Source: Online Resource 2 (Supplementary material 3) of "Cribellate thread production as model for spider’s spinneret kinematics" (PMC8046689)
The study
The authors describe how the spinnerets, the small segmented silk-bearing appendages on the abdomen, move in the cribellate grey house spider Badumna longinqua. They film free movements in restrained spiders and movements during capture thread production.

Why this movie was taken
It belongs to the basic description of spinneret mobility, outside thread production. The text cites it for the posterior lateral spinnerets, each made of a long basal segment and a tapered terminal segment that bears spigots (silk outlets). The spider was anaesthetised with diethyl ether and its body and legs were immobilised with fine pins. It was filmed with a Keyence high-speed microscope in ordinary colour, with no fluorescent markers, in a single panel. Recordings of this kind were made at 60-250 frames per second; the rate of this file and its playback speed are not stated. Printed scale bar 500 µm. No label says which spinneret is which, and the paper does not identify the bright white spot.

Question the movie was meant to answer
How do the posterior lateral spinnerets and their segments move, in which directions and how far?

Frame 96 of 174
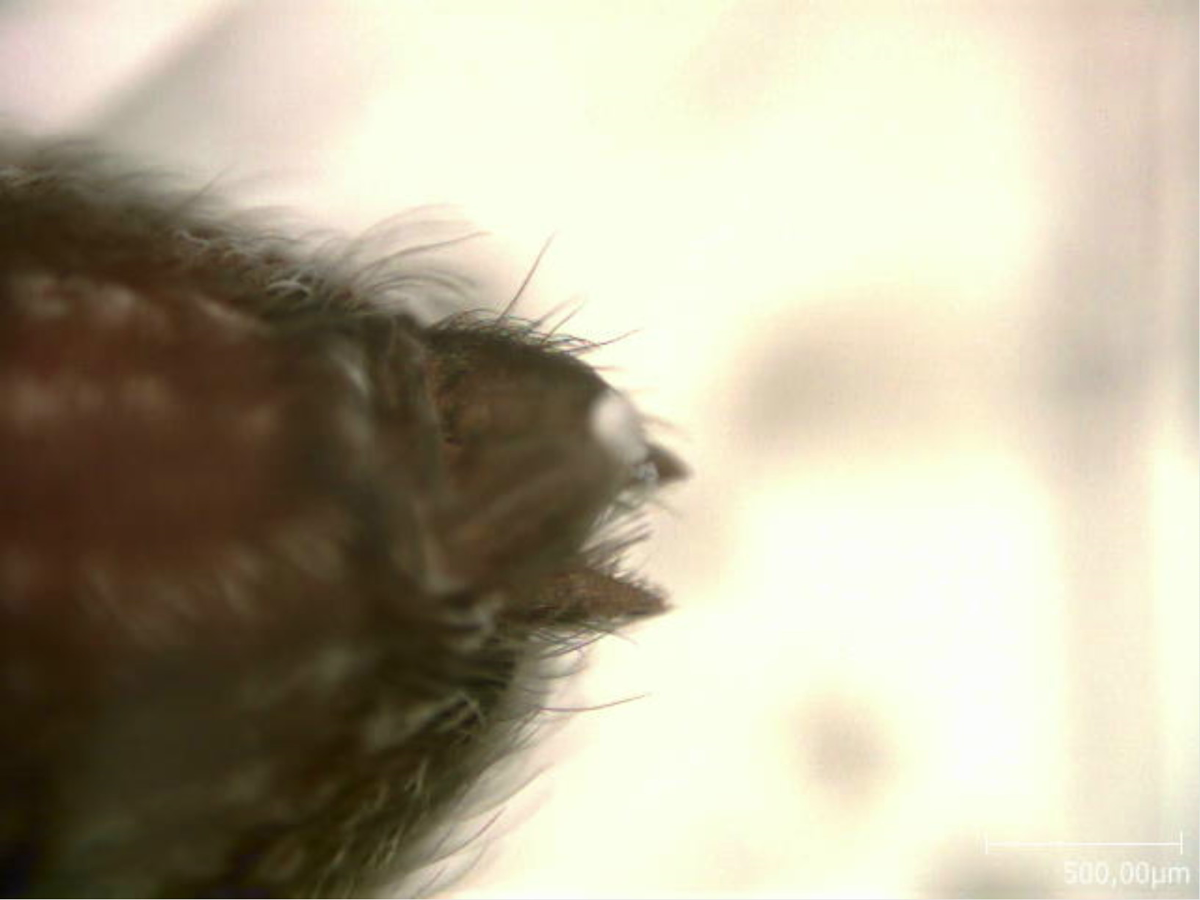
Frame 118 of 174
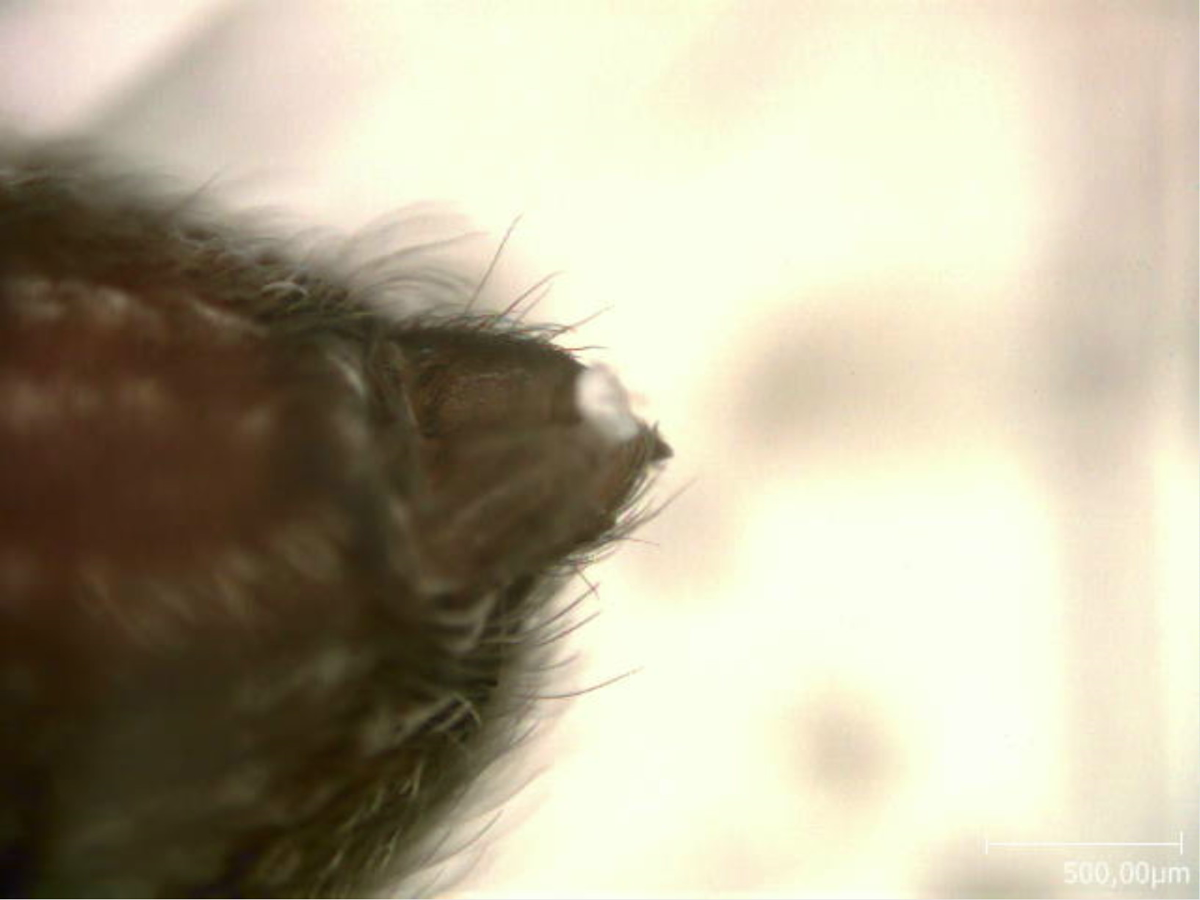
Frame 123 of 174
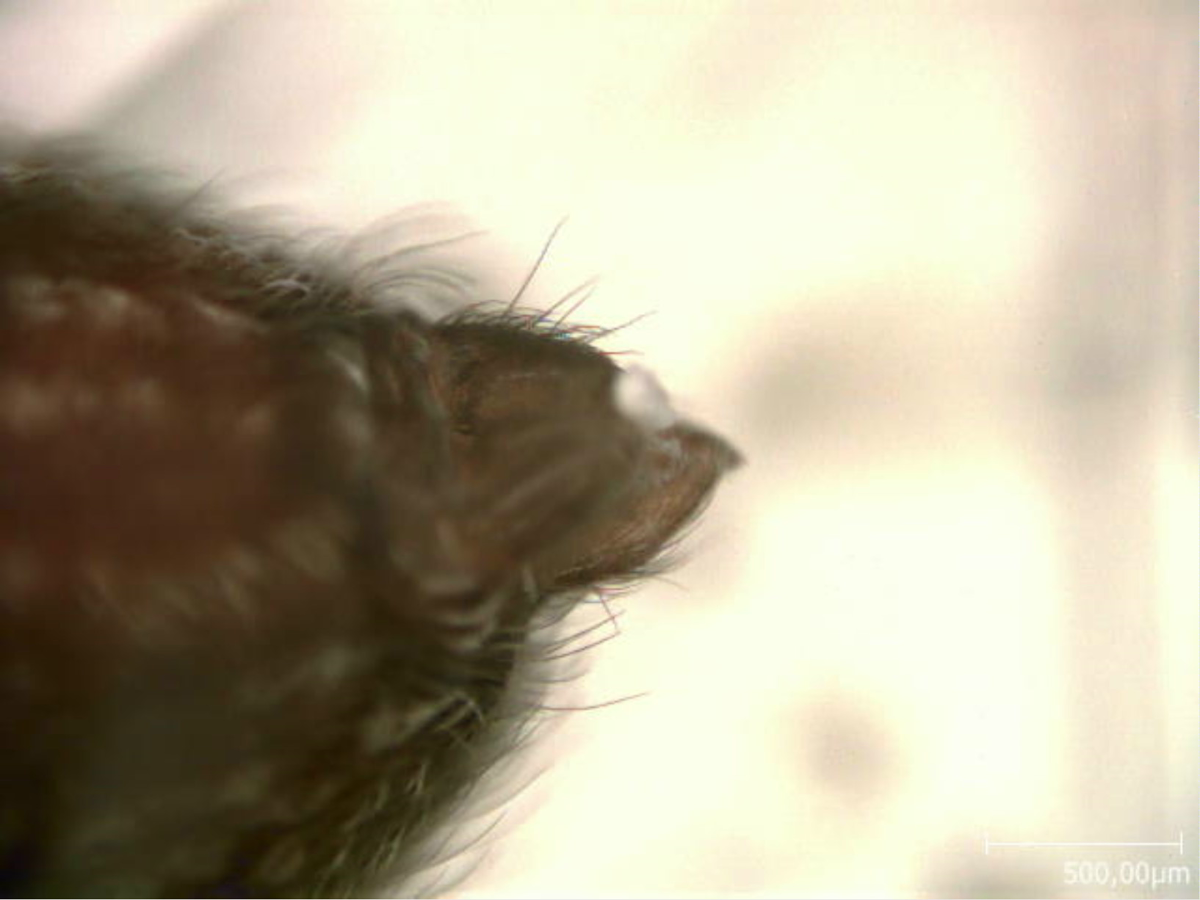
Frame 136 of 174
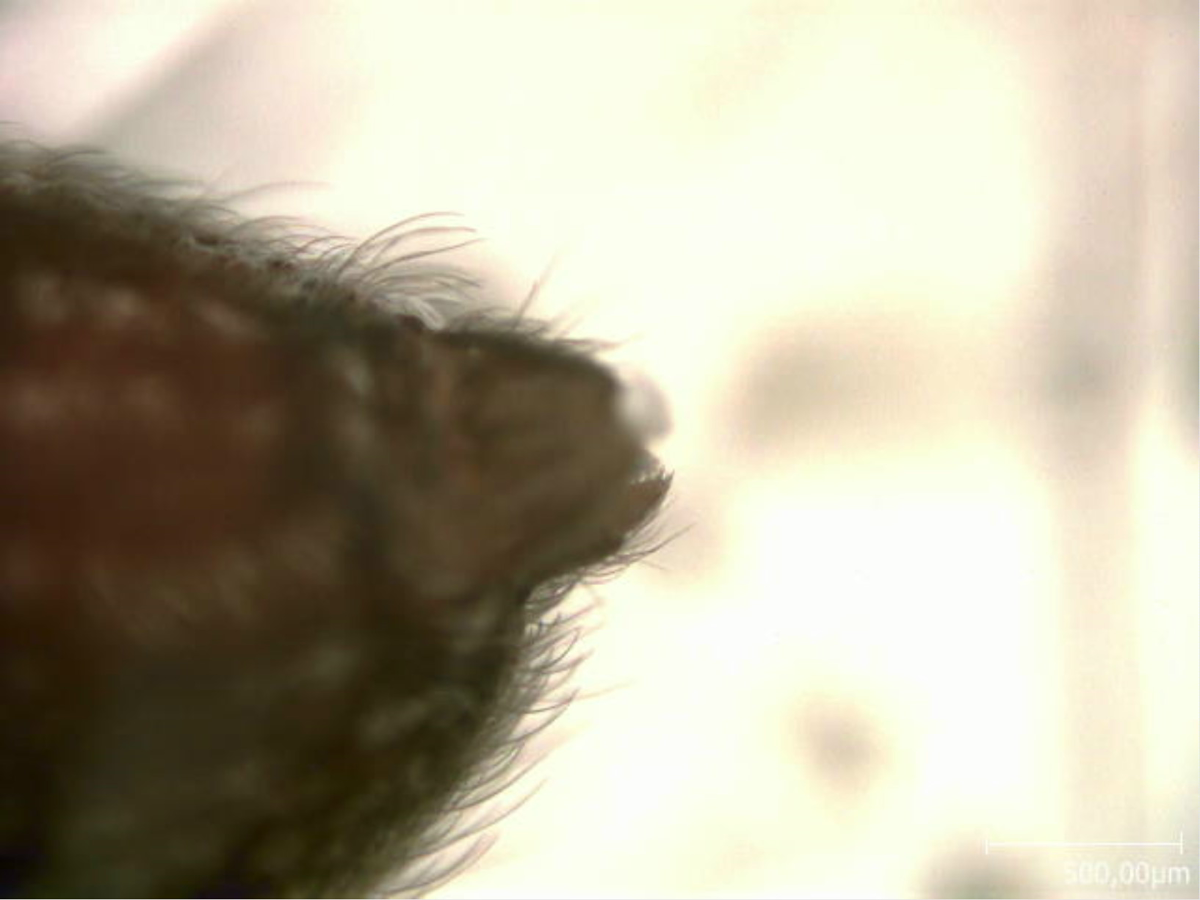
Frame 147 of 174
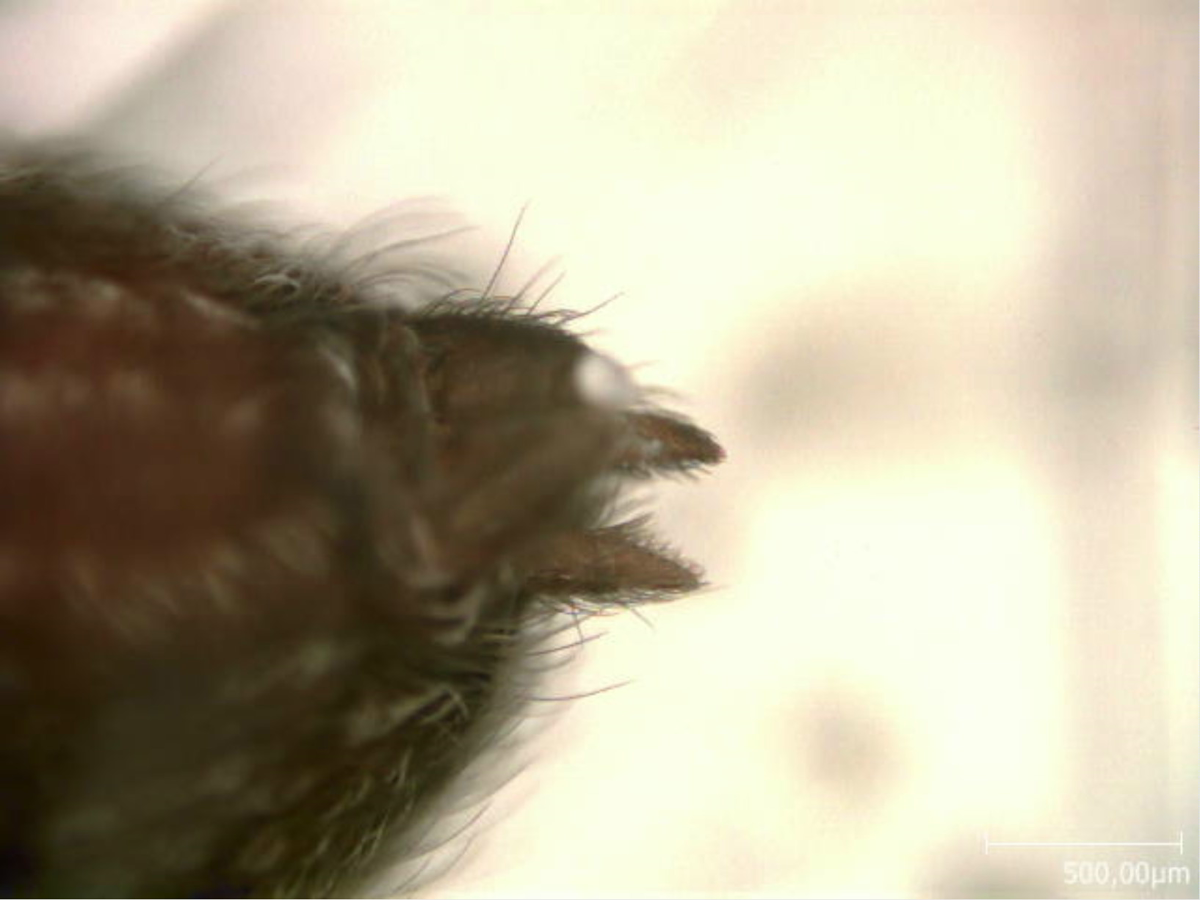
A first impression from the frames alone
Two different ways of closing: withdrawal with the terminal segment exposed, versus folding at the distal joint. Seen: at 94-99 (and similarly 139-144) the near spinneret is short, with little more than its conical terminal segment showing, pointing rearward. At 1 and 159-174 the basal part stays visible and the terminal segment bends inward across the neighbour's rear edge. Inference: the animal may have two storage configurations, one by withdrawing or tilting the base and one by distal flexion, with separate muscles or a different balance of muscle and haemolymph pressure. The study's question concerns direction and range, so closing by two routes would add a separate degree of freedom. Foreshortening in depth could mimic withdrawal.

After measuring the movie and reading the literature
A silk spinneret shortens as well as folds
In one anaesthetised spider a two-part silk-bearing appendage shortens in the picture, probably by drawing its base inward but possibly by tilting in depth, and at other times bends at its second joint; the source paper already describes both abilities.

No second view exists, so the test that would decide between withdrawal and tilt cannot be run. What follows is one animal in one movie: two short bouts of the near posterior lateral spinneret, one of them fully measured, and two folded stretches too blurred to measure.

The spinneret has a long basal segment and a tapered, spigot-bearing tip. In some frames little more than the tip shows; in others the tip bends at the distal joint. Both postures are real.

Between frames 85 and 99 the tip moves 144 px towards the body, roughly 370 µm, while the abdomen hardly shifts. Near its apex the cone keeps its width to frame 94. A pale ring at the distal joint stays 80-85 px behind the apex in frames 89-92 (by eye), so most of the loss is in the visible basal part. The tip's edge stays 7-10 px wide; the same measure gives 19-23 px when this spinneret is visibly blurred. Tilt alone should carry the joint about 475 µm in depth (inference).

Several measurements go the other way. By frame 99 the cone is about 30% wider 40 px behind its apex, and joint-to-tip length is about 20% less than in frame 85. The edge softens from 7.4 to 10.0 px. The far spinneret shortens in the same frames and comes towards focus, 26 to 12 px, so the paired movement includes depth. The blurred control frames also contain fast motion and a focus change. I therefore put withdrawal as the main cause at about 55% and foreshortening at about 38%.

A comparable stub appears in the ventral movie, again in a single view; none was seen in sampled spinning frames. Two separate storage states are not supported: at 134-136 the spinneret is short and adducted together, and in 159-174 the far spinneret is not closed. The structure crossed by the folded tip is best read as an anterior lateral spinneret. Muscles and haemolymph pressure were not tested.

The source paper already says that the segments can be inverted, shortening the spinneret, and that they move synchronously or independently, citing this movie. Figure 2d draws inversion at both joints. The text adds that terminal inversion is not used in spinning, whereas folding is. Only the measurement of one bout, and a hint that the basal part shortens most, are left as additions. Searches found no closer open paper.

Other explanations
1. Foreshortening: the base pitches in depth and the distal joint partly compensates. About 38% as the main cause. For: single view; far PLS changes focus as it shortens; blunter cone, shorter joint-to-tip and slightly softer edge by 99. Against: near edge stays well below the blurred values; near-apex profile steady to 94.
2. Base only hidden behind the anterior spinneret: about 4%. Against: the tip itself moves 144 px against a nearly still abdomen. It may still add to the loss of visible base.
3. Drift, refocus or splice: about 1% for 85-99. Refocus does spoil comparison with 1 and 159-174.
4. Remaining about 2%: terminal segment sliding into the basal one as the main part. Against: by the eye-read ring it accounts for at most about 20-25 of 144 px.

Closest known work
Nearest: PMC8046689 (opened, source). Same species and same movie; reports inversion of segments with loss of length and independent folding of the terminal segment. Left as new: only a measurement of one bout, and an uncertain hint that the basal part shortens most.
PMC6872738 (opened, passages): adducted posterior and abducted median spinnerets in cribellate spinning; no withdrawal in the passages returned.
PMC11286164 (opened, passages): Kukulcania thread mechanics; no withdrawal in the passages returned.
PMC10700320 (opened; search for retract, posterior lateral, PLS, muscle gave no match): symmetric spinneret movement by its abstract.
Older muscle anatomy (Glatz 1972, 1973; Whitehead and Rempel 1959) is cited by the source and was not available here.

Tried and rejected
Phase correlation of abdomen patches is unreliable between distant focal settings; used for 83-99 only. First script ran out of memory. Automatic scale-bar detection printed nothing; read from the plot. Width profiles from 60 px behind the tip merge with body and setae and were not used. Terminal length in folded frames not measured (blur). Far-PLS length not tracked. Second bout lacks a usable profile. Spinning movie viewed at sampled frames only. Seven searches found no open paper on PLS withdrawal other than the source; they match titles and abstracts only. An earlier draft gave withdrawal 70%; lowered after weighing the counter-measurements.

